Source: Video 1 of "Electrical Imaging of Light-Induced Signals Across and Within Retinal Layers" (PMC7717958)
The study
The authors place 500 µm thick vertical slices of adult mouse (C57BL/6J) retina, cut side down, on a high-density CMOS microelectrode array, project light onto the photoreceptor layer through a 45° mirror, and record local field potentials.

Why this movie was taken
It is one of a set comparing light stimuli of different durations and backgrounds. The label reads "control-10 ms-local background": an untreated slice given a 10 ms pulse (490 nm, 100 × 30 µm) on a dimmer background of the same small size. This is not a camera image: each pixel is one electrode (16 µm spacing, about 1 mm across), coloured by extracellular voltage from -0.17 mV (blue) to 0.12 mV (red). The authors read negative voltage as cell depolarization and positive as hyperpolarization. The slice outline, layers and stimulus position are not marked. The printed clock runs from 0 to 800 ms over 161 frames, about 5 ms per frame; when the light comes on relative to this clock is not stated.

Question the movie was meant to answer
Does a brief, local light pulse change the voltage across the array, and if so where, when and over what area?

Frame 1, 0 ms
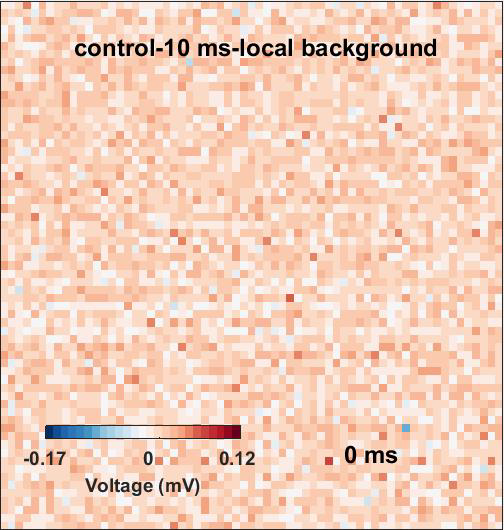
The retina slice is electrically quiet at this point, with no layer or patch of cells producing a coordinated field. Its wall of neurons, roughly 200 µm deep in mouse, lies edge-on across the electrodes, so photoreceptors, bipolar cells and ganglion cells should sit over different rows.

In other work, photoreceptors in dim light keep cation channels open and release glutamate steadily. A flash activates the phototransduction cascade, cGMP falls, the channels close, and the cells hyperpolarize. The drop in glutamate then depolarizes ON bipolar cells through mGluR6 and TRPM1 and hyperpolarizes OFF bipolar cells; horizontal and amacrine cells spread and shape the signal sideways. Each electrode sums the extracellular currents of many such cells, probably with a contribution from Müller glia. The 10 ms local pulse tests how far, and for how long, a small group of photoreceptors can drive this circuit.

Here voltage averages zero across the array, so the retina shows no general hyperpolarization or depolarization. Stronger values, with a spread of about 0.015 mV, occur on isolated electrodes whose neighbours do not share them, which suggests electrode variability rather than cell activity. Either the light has not yet come on, or its signal has not yet developed.

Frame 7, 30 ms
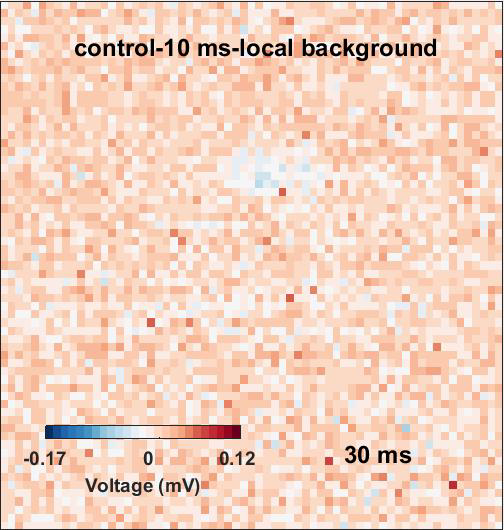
A small group of retinal neurons has begun to produce a coordinated response, the first local field in this recording. Across a cluster of neighbouring electrodes the average voltage falls about 0.004 mV below the surroundings by 15 ms, 0.009 mV by 20 ms and 0.026 mV by 30 ms, when the patch spans roughly 190 by 110 µm. The authors would read this as depolarization. The rest of the array stays near zero, as expected if only locally lit photoreceptors are driving it.

Light hyperpolarizes photoreceptors, so a depolarizing signal probably comes from ON bipolar cells, whose TRPM1 channels open as glutamate falls and draw current inward. The early photoreceptor current could also contribute, because closing outer-segment channels changes the current loop along the whole cell. The patch is wider than the 100 µm stimulus, which could reflect volume conduction, scattered light or lateral signalling. Latency cannot be given without the light onset.

The isolated strong values mostly persist on the same electrodes, so they are largely fixed offsets and not neuronal activity.

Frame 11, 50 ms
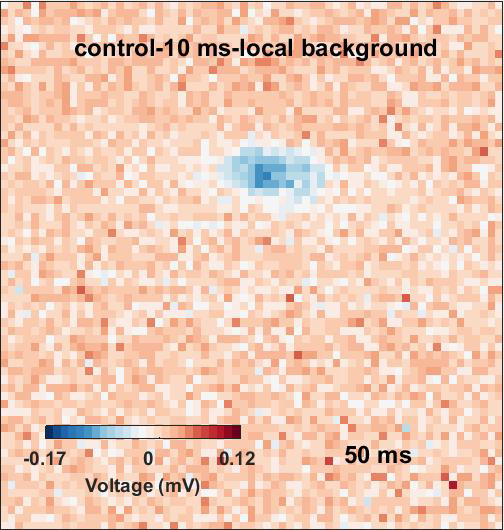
The lit circuit is now strongly engaged: the same group of retinal cells draws steadily more current, deepening the core of the negative field from an average of about -0.026 mV to -0.074 mV over 20 ms, with its deepest electrode near -0.12 mV. The response fills in as a fairly smooth patch, about 190 by 100 µm at half its depth and strongest in the middle. That half-depth outline hardly widens while amplitude almost triples, so current is building in place rather than travelling as a wave along the retina.

If this is the light response, the pulse must have started by 15 ms and ended by 25 ms, so this growth outlasts the light. Such a delay fits slow biochemistry: phototransduction must lower glutamate release, then the mGluR6 cascade must shut off before TRPM1 channels open in ON bipolar cells. That identity remains a guess without marked layers or synaptic blockers, although in mouse retina on another electrode array an mGluR6 agonist abolished the ON bipolar b-wave (PMC4969741).

Beside one long edge of the patch a faint positive field, about 0.007 mV above tissue farther along that side, grows with the response. It is probably where some of the current drawn in by these cells returns.

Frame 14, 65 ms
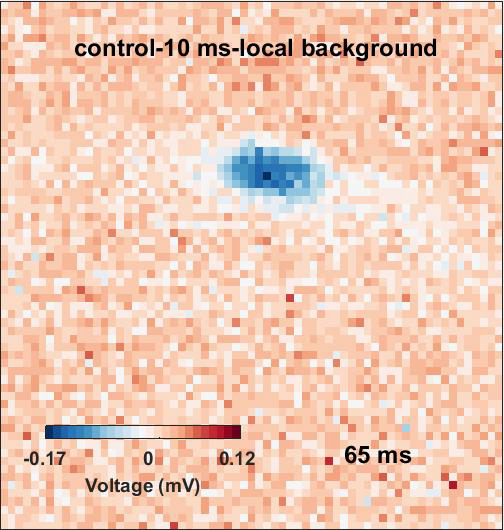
The lit circuit is still recruiting inward current, with no sign yet of peaking. The negative field deepens at each 5 ms step, from an average of about -0.074 mV at 50 ms to -0.11 mV across the core, and about -0.12 mV in the middle. One electrode reaches the -0.17 mV end of the scale, so its true value may be larger.

The flanks have deepened together with the core, and the half-depth outline stays near 190 by 110 µm. This supports a common drive to a fixed group of cells, probably ON bipolar cells whose TRPM1 channels are still opening, rather than a spreading wave.

A faint negative band now extends from both ends of the patch. Averaged over many electrodes it lies about 0.015-0.025 mV below its surroundings on one side and 0.01-0.015 mV on the other, and it reaches the edges of the array. It may follow a retinal layer, driven by scattered light, lateral signalling or passive field spread. The weak positive field beside one long edge persists at about 0.007 mV, probably a return path for part of the current.

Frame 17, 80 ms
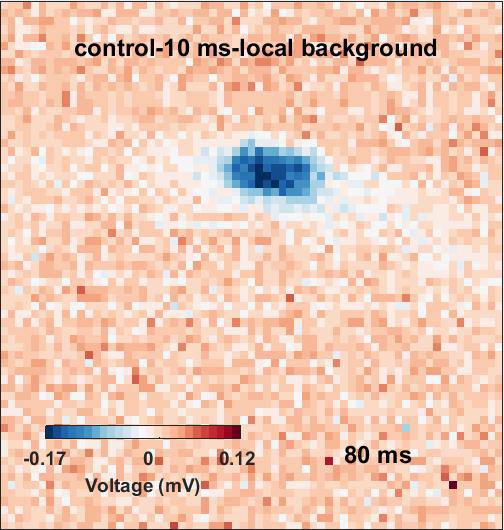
The lit circuit is still strengthening, probably as more TRPM1 channels open in ON bipolar cells, although the rise has slowed to about 0.0015 mV per ms from 0.0024 between 30 and 50 ms. The core deepens on average from about -0.11 to -0.13 mV, and to about -0.14 mV in the middle. A handful of its electrodes now sit at the -0.17 mV limit, so the true maximum is hidden. The half-depth outline does not widen, again indicating more current from the same cells.

The faint lateral band is now more convincing: it forms a curved strip running from both ends of the patch to the edges of the array, stronger on one side (about 0.03 mV below its surroundings near the patch) than on the other. Uniform passive spread would not favour this line, so the band probably follows a curved retinal layer; a full-field recording from the same set fills the same arc. It develops only 5-20 ms behind the core. Scattered light weakly driving neighbouring photoreceptors, lateral signalling through horizontal, amacrine or gap-junction-coupled cells, or uneven tissue resistance could explain it. A positive field of about 0.008 mV beside one long edge probably marks returning current.

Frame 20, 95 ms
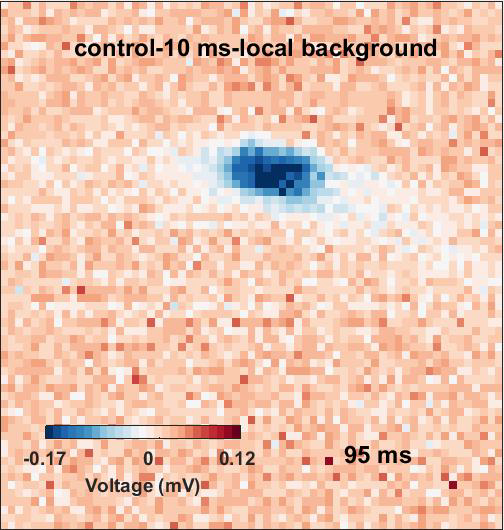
The lit circuit is nearing its maximum but still strengthens slightly. Electrodes at the -0.17 mV limit increase from about five to fourteen and merge across the middle and toward the end facing the stronger lateral band. Most of this gain occurs by 90 ms, and the last 5 ms adds little, although clipping could hide further growth. Both ends of the patch also deepen by about 0.006-0.013 mV, so the rise is still shared by the whole group.

The half-depth outline is almost unchanged, so the larger clipped core means deeper voltage in an engaged region rather than outward travel. If this is the light response, the light has been off for at least 70 ms. In other work the ERG b-wave also outlasts a brief flash; its origin in ON bipolar cells, Müller glia or both is still debated, but it is linked to a current sink in the outer plexiform layer (PMC10351385). Here, TRPM1 opening is probably approaching balance with channel closure and photoreceptor recovery.

The lateral bands deepen by only a few thousandths of a millivolt. The positive field beside one long edge, about 0.009 mV, still grows with the negative one, as expected of a source paired with this sink.

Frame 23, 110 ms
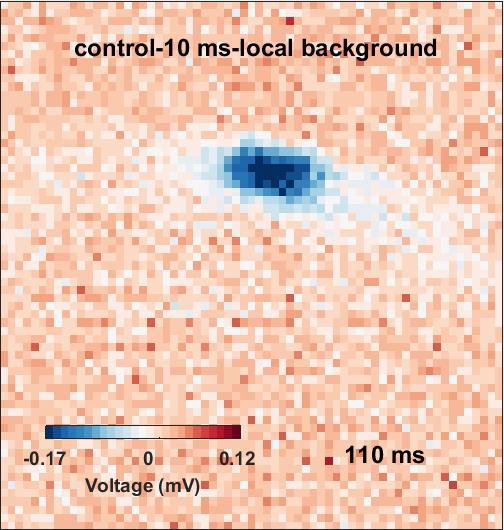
The lit circuit is now close to a plateau. Its core has almost stopped gaining electrodes at the -0.17 mV limit (about 14 to 15), and the average over the core deepens by only about 0.002 mV, although clipping still hides the true peak. Membership changes slightly, with one or two electrodes joining on the side away from the stronger lateral band while one or two nearer it ease just above the limit.

The two ends of the patch, which are not clipped, add only about 0.003 mV each. They are levelling off at nearly the same moment as the middle, so the plateau is shared by the whole group and not an artefact of the voltage limit. In the middle and at the flanks alike, TRPM1 opening in ON bipolar cells is probably nearly balanced by closure.

The lateral bands deepen by 0.001-0.002 mV at most, which is within electrode variability, so they too are levelling off. The weak positive field beside one long edge holds at about 0.009 mV. No recovery is evident.

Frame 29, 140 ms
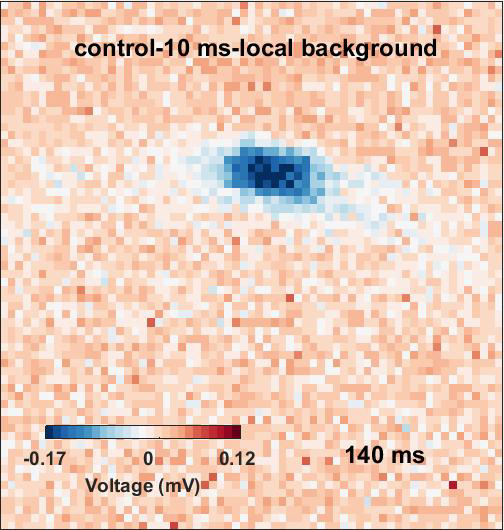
The lit circuit has passed through a broad plateau and its core is just starting to lose current. The group of electrodes at the -0.17 mV limit stays compact and roughly as large as before to about 130 ms, then thins by 140 ms as several members ease slightly above the limit. Averaged over the core the loss is about 0.005 mV, and clipping hides exactly when the true peak fell. The half-depth outline keeps its place and size, so the responding cells still hold most of their depolarization.

Such a slow turnover would fit photoreceptors beginning to recover: as cGMP is restored, glutamate release rises and mGluR6 signalling closes TRPM1 channels in ON bipolar cells. Inhibition from amacrine cells could also contribute.

The stronger lateral band eases with the core, by about 0.004 mV. Beyond the opposite end the weak band holds or deepens by 0.001-0.002 mV, peaking near 145-150 ms, which would fit slightly later, weaker drive along the retina but is close to electrode variability. The positive field beside one long edge persists at about 0.009 mV.

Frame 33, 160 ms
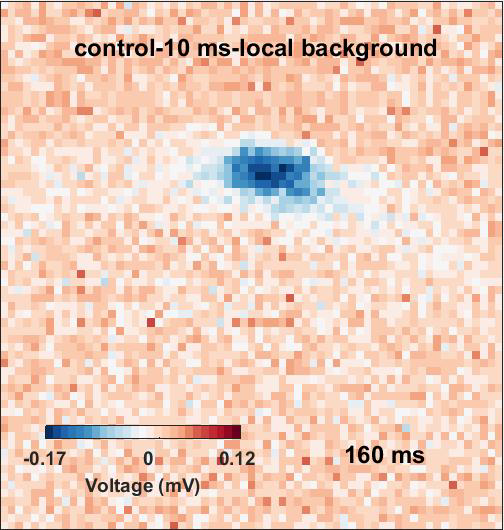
The lit circuit is now clearly recovering: its cells draw less inward current at nearly every step, confirming the turnover suspected at 140 ms. Electrodes at the -0.17 mV limit drop from about twelve to three, and the core eases on average from about -0.138 to -0.123 mV. The edges weaken too, by about 0.013-0.016 mV, while the patch keeps its place and outline. The field is therefore shrinking in amplitude rather than moving, as expected if a shared drive is fading.

The visible loss runs at about a third of the speed of the rise between 30 and 50 ms, though clipping hides part of the core's decline. This asymmetry fits gradual photoreceptor recovery, with returning glutamate closing TRPM1 channels in ON bipolar cells; amacrine inhibition or slow Müller glial currents could also shape the decay.

The stronger lateral band also loses about 0.003-0.004 mV, and the opposite one little or nothing. The positive field beside one long edge begins to decline, to about 0.008 mV, in step with the patch. The patch itself shows no positive rebound.

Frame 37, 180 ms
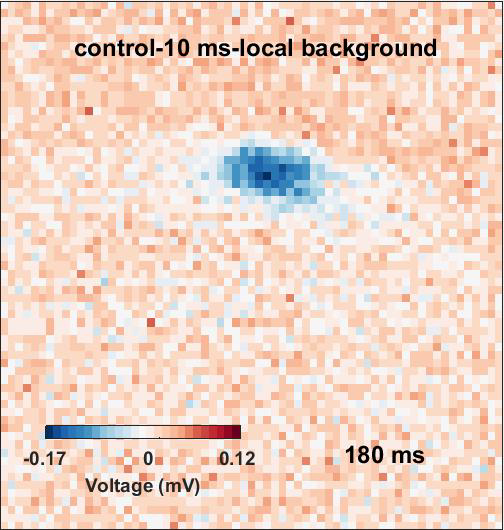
The lit circuit continues to lose inward current, and its decline can now be followed across nearly the whole core because clipping hides only one electrode, down from three. Relative to its surroundings the core eases by about 0.016 mV in 20 ms, roughly a third of the rate of the rise between 30 and 50 ms. Its average is now about -0.11 mV, with most electrodes between -0.08 and -0.14 mV.

The core and edges weaken together without the patch moving, which supports a fading shared drive. Photoreceptor recovery is probably returning glutamate to ON bipolar cells and closing TRPM1 channels, though amacrine inhibition could give a similar decline. The lateral bands fade proportionally faster than the core, losing about a third to a half of their depth, so the weakly driven tissue along the layer recovers earlier.

A slight shift toward negative values spreads across the array, about 0.005-0.007 mV on both sides of the patch by 180 ms. Because it is shared by tissue far from the patch on either side, baseline fluctuation is likelier than a delayed signal from other retinal layers. The patch shows no positive rebound.

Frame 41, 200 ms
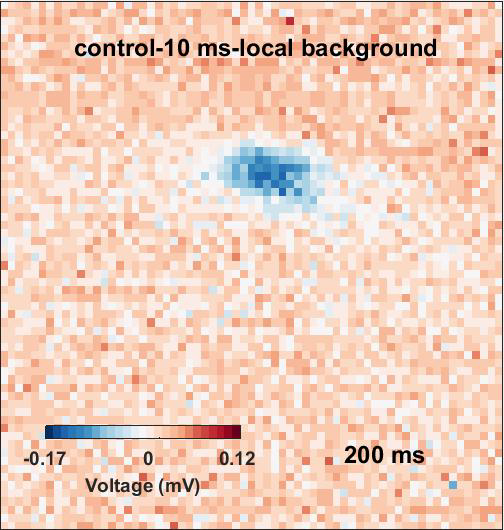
The lit circuit keeps losing inward current, and no core electrode is pinned at the -0.17 mV limit from 190 ms on, so the whole decline is now measurable. The core average eases to about -0.10 mV, with most electrodes between -0.07 and -0.13 mV. Relative to its surroundings it loses about 0.01 mV in these 20 ms, a little slower than in the previous 20 ms. The half-depth outline remains about 190 by 110 µm: the middle and both ends lose current together, as expected if one shared drive fades across the whole group. Returning photoreceptor glutamate is probably still closing TRPM1 channels in ON bipolar cells, with amacrine inhibition a possible contributor.

The lateral bands hold their depth relative to nearby tissue, at about 0.01-0.02 mV, although individual electrodes look less negative. That apparent fading comes from the slight array-wide shift, which has reversed by about 0.005 mV on both sides of the patch; such a brief excursion behaves like baseline fluctuation rather than a signal in other layers. The patch shows no positive rebound, and a weak positive field of about 0.007 mV remains beside one long edge.

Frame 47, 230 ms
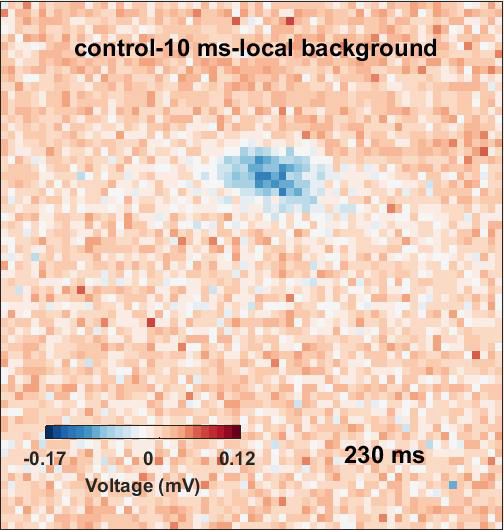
The lit circuit keeps shedding inward current at a steady, unhurried pace. The core eases by about 0.016 mV over these 30 ms, to an average near -0.08 mV and mostly between -0.06 and -0.11 mV, while the tissue just beyond its ends lies near -0.03 mV. The patch stays in place and keeps its outline, so the same cells are repolarizing together. At least 200 ms after the pulse, if this is its response, they still hold perhaps half or more of the largest recordable signal. Photoreceptors are probably still restoring cGMP and glutamate release, which gradually closes TRPM1 channels in ON bipolar cells; slow Müller glial currents could prolong the tail.

The patchiness within the core is probably partly electrode offset or coupling, because the same individual electrodes remain deepest as their neighbours fade.

The lateral bands still lie about 0.011-0.018 mV below nearby tissue, almost as at 200 ms, so weakly driven cells along the layer keep a small inward current. The weak positive field beside one long edge also persists at about 0.007 mV. The patch itself shows no hyperpolarizing rebound.

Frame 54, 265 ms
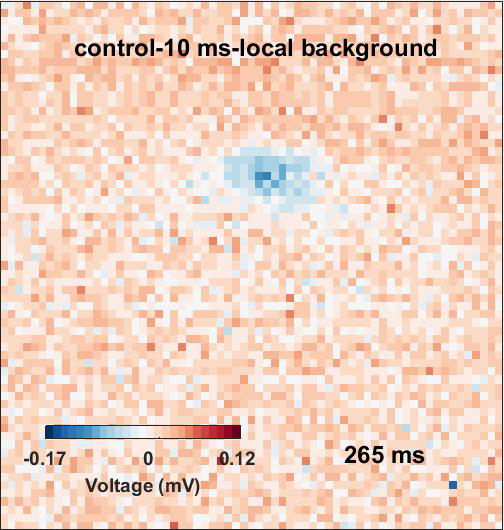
The lit circuit continues to repolarize as one unit. The core loses about 0.017 mV over these 35 ms and now averages about -0.065 mV, nearly half of the largest recordable signal. The middle and both ends each lose almost exactly the same amount, and the half-depth outline stays near 190 by 110 µm, so weak depolarization still occupies the original area without moving or shrinking. Such uniform decay favours one shared cause, probably returning photoreceptor glutamate closing TRPM1 channels, over separate recovery in core and flank cells; a slow Müller glial current shared by the same area could add to it. The lateral bands fade as well, to about 0.007-0.012 mV below nearby tissue.

Two adjacent electrodes stay near -0.11 mV, one of them deepening briefly by about 0.01 mV after 255 ms, while their neighbours fade. An isolated electrode far from the patch also swings from about -0.1 to -0.14 mV by 255 ms. Single-electrode drift is therefore likelier than a pocket of renewed activity. The patch shows no positive rebound.

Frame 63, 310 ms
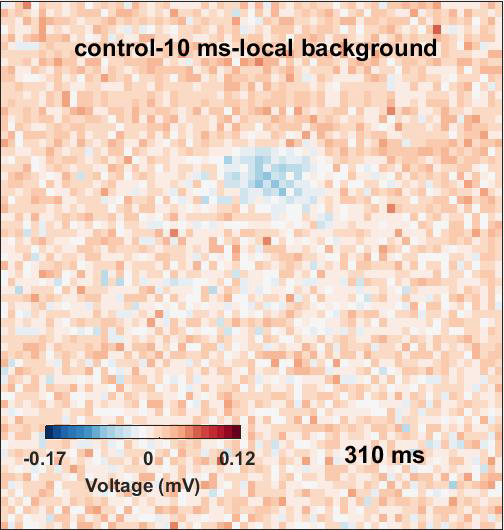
The lit circuit has moved into a slower recovery: its cells still draw a weak net inward current, but the decline is easing off. The core loses only about 0.015 mV over these 45 ms, leaving an average near -0.05 mV with most electrodes between -0.04 and -0.07 mV, and its smooth outline breaks up as the signal nears electrode variability. Such a tail would fit the last TRPM1 channels closing in ON bipolar cells as photoreceptor glutamate returns, or slow currents in Müller glia. The lateral bands have faded to about 0.004-0.007 mV below nearby tissue, and the positive field beside one long edge to about 0.003 mV.

The two outlying core electrodes ease to about -0.07 to -0.08 mV and remain among the deepest. The isolated distant electrode recovers about halfway to baseline, so these were transient excursions, not steady drift.

From about 290 ms, faintly negative electrodes become more common away from the patch, as at 175-180 ms. The shift is only about 0.003-0.005 mV and appears on both sides of the patch, which suggests baseline fluctuation more than delayed inner-retinal activity. No positive rebound is visible in the patch.

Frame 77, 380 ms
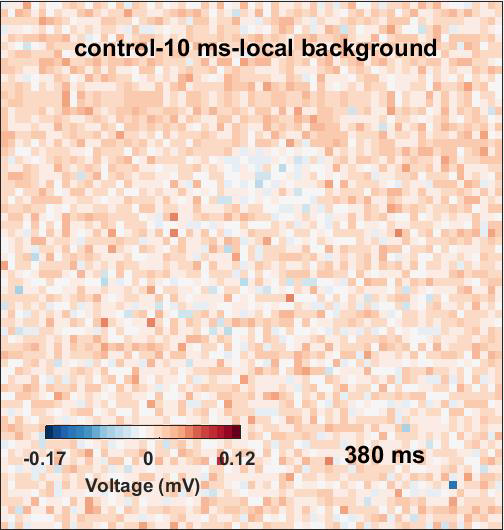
The lit circuit has largely repolarized. The core rises from an average of about -0.05 mV to -0.028 mV, fading progressively in place, with scattered electrodes still around -0.04 to -0.06 mV at 380 ms. It lies about 0.022 mV below its surroundings, roughly a seventh of the largest recordable signal, so these cells probably still draw a little net inward current, at least 350 ms after the pulse if this is its response. Photoreceptor glutamate release is probably nearly restored, leaving few extra TRPM1 channels open in ON bipolar cells; slow Müller glial currents could supply the residue. The stronger lateral band can no longer be told from nearby tissue. The patch shows no positive overshoot.

The faintly negative state of the wider array persists on the side that showed it most. It includes tissue more than 400 µm from the patch, deeper than the retinal wall, so baseline fluctuation remains likelier than delayed inner-retinal activity.

A single distant electrode plunges to about -0.13 mV by 380 ms. Its neighbours do not follow, and the change lasts far longer than a spike, so electrode instability is likelier than neuronal firing.

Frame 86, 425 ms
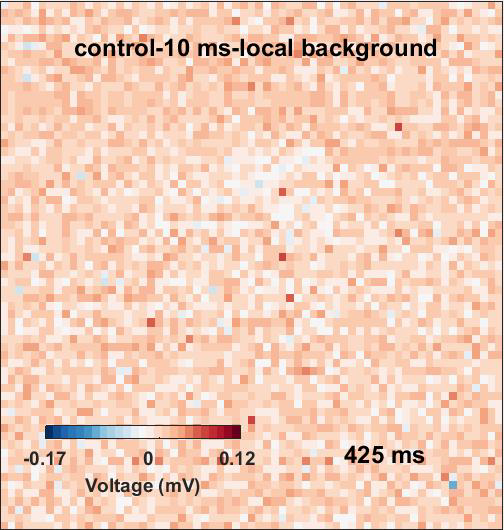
The lit circuit retains only a trace of its response, and its last recovery is now mixed with a shift across the whole array. The core rises from about -0.028 to -0.011 mV, but electrodes far beyond it also become about 0.008-0.01 mV more positive, especially between 400 and 420 ms. The patch therefore still sits about 0.015 mV below its surroundings, so its cells have recovered less than its absolute voltage suggests. The last TRPM1 channels closing in ON bipolar cells, or slow Müller glial currents, could sustain this remnant.

The faintly negative region beside the patch is lifted by the same shift, as is tissue on the opposite side. Hyperpolarization would hardly be so uniform over the array, so this supports baseline fluctuation and leaves no sign of separate inner-retinal activity.

The distant electrode reaches the -0.17 mV limit by 390 ms and partly recovers after 410 ms. Several others, one in the patch, turn strongly positive without their neighbours, so they show no coordinated rebound.

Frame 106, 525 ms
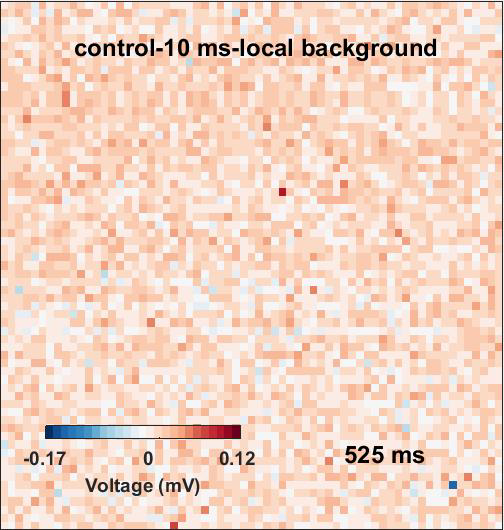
The lit circuit has returned to baseline within what this array can resolve. The core still sits about 0.015 mV below its surroundings at 440 ms and 0.009 mV below at 475 ms, when it is already hard to make out electrode by electrode. Its average joins the surroundings by about 510-525 ms. It disappears in place with no coordinated positive overshoot, so the same cells appear to repolarize fully. Photoreceptor glutamate has probably recovered enough to close the extra TRPM1 channels in ON bipolar cells. If this is the light response, a 10 ms pulse drove nearly 500 ms of detectable current, with a tail far longer than the rise, which slow Müller glial currents may have extended.

By 510-525 ms, the array again drifts about 0.007 mV toward negative values on both sides of the former patch. Because this returns after the response has gone and spares neither side, it favours baseline fluctuation over delayed inner-retinal activity.

The distant electrode briefly recovers near 440 ms, then plunges again to about -0.15 mV; one former patch electrode jumps to roughly 0.09 mV. Neighbours follow neither, supporting electrode instability.

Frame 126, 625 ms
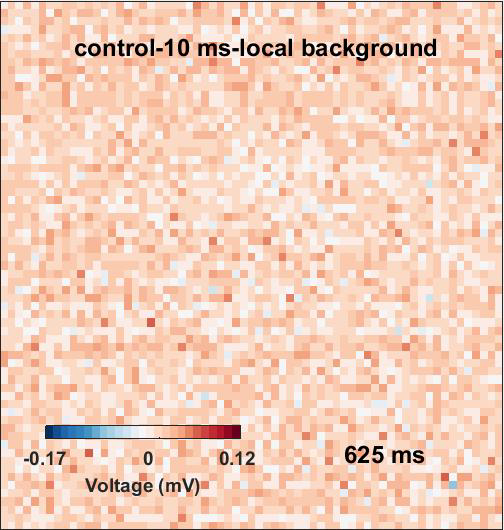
The lit circuit rests only briefly: a very weak second negativity begins to form where the first response occurred. The former patch cannot be told from its surroundings to about 570 ms, then falls about 0.006 mV below them by 590 ms and 0.012 mV by 625 ms. Same-sized groups of electrodes elsewhere vary by only about 0.003 mV, so it is probably a local signal, although it is hard to see electrode by electrode. It comes some 550 ms or more after the pulse, if that ended by 25 ms, which is late for a direct ON bipolar response. A slow Müller glial current, an OFF bipolar rebound or feedback from amacrine cells could each contribute. No hyperpolarizing rebound is seen.

The array-wide drift lasts to about 590 ms. It then reverses by 610-625 ms, as electrodes on both sides of the patch become about 0.005 mV more positive, so it again behaves like baseline fluctuation. The patch moves the opposite way, which separates it from this drift.

The former patch electrode swings from about 0.09 to -0.05 mV and back to 0.03 mV, and the distant one, at its deepest near 540 ms, recovers unevenly to around -0.08 mV. Their neighbours follow neither, which still points to unstable electrodes.

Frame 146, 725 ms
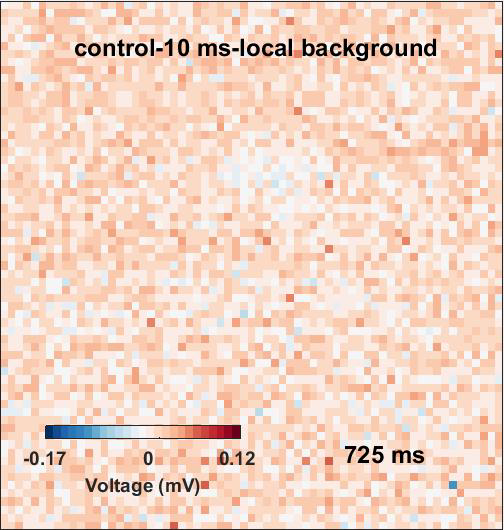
The lit circuit is drawing inward current again, very weakly, as the second negativity continues to grow where the first response occurred. A patch becomes visible by 640-660 ms. It persists, and by 725 ms it measures about 190 by 160 µm at half its depth, with an average near -0.023 mV and several electrodes near -0.04 mV. It deepens from about 0.012 to 0.021 mV below its surroundings, a small fraction of the first response. Because the wider array does not follow it steadily, local activity is likelier than baseline drift.

A fading tail should not grow, so a new or delayed process is at work in these cells. Its slow rise over more than 100 ms contrasts with the first response, which gained several times as much in its first 30 ms. Returning glutamate could overshoot and depolarize OFF bipolar cells, or amacrine feedback or slow Müller glial potassium currents could contribute; these frames cannot distinguish them.

The distant unstable electrode, back near baseline at about 650-660 ms, plunges again near 710 ms, without its neighbours.

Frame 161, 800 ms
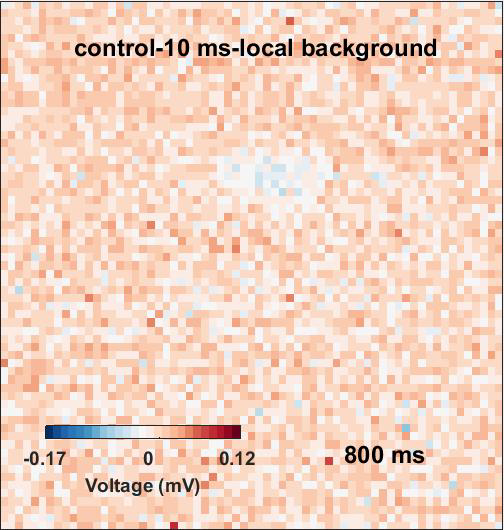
The lit circuit's second negativity is now established, though it stays weak. The patch continues to deepen, quickly to about 760 ms and then very slowly to 800 ms. The core averages about -0.03 mV, with individual electrodes down to -0.06 mV, and lies about 0.028 mV below its surroundings, less than a fifth of the first response's largest recordable depth. It keeps roughly the first response's place and an outline near 190 by 100 µm at half its depth, so current is again drawn by much the same group of cells, which favours local activity over drift.

Such a slow rise with a late levelling fits prolonged feedback or glial current better than a second fast bipolar-cell response. Slow Müller glial currents, an OFF bipolar-cell rebound or amacrine feedback all remain guesses. A response to the steady local background is also possible.

One patch electrode briefly reaches about -0.095 mV near 775 ms without its neighbours, and the distant unstable one recovers partway, to about -0.06 mV.

The recording ends before this phase resolves.

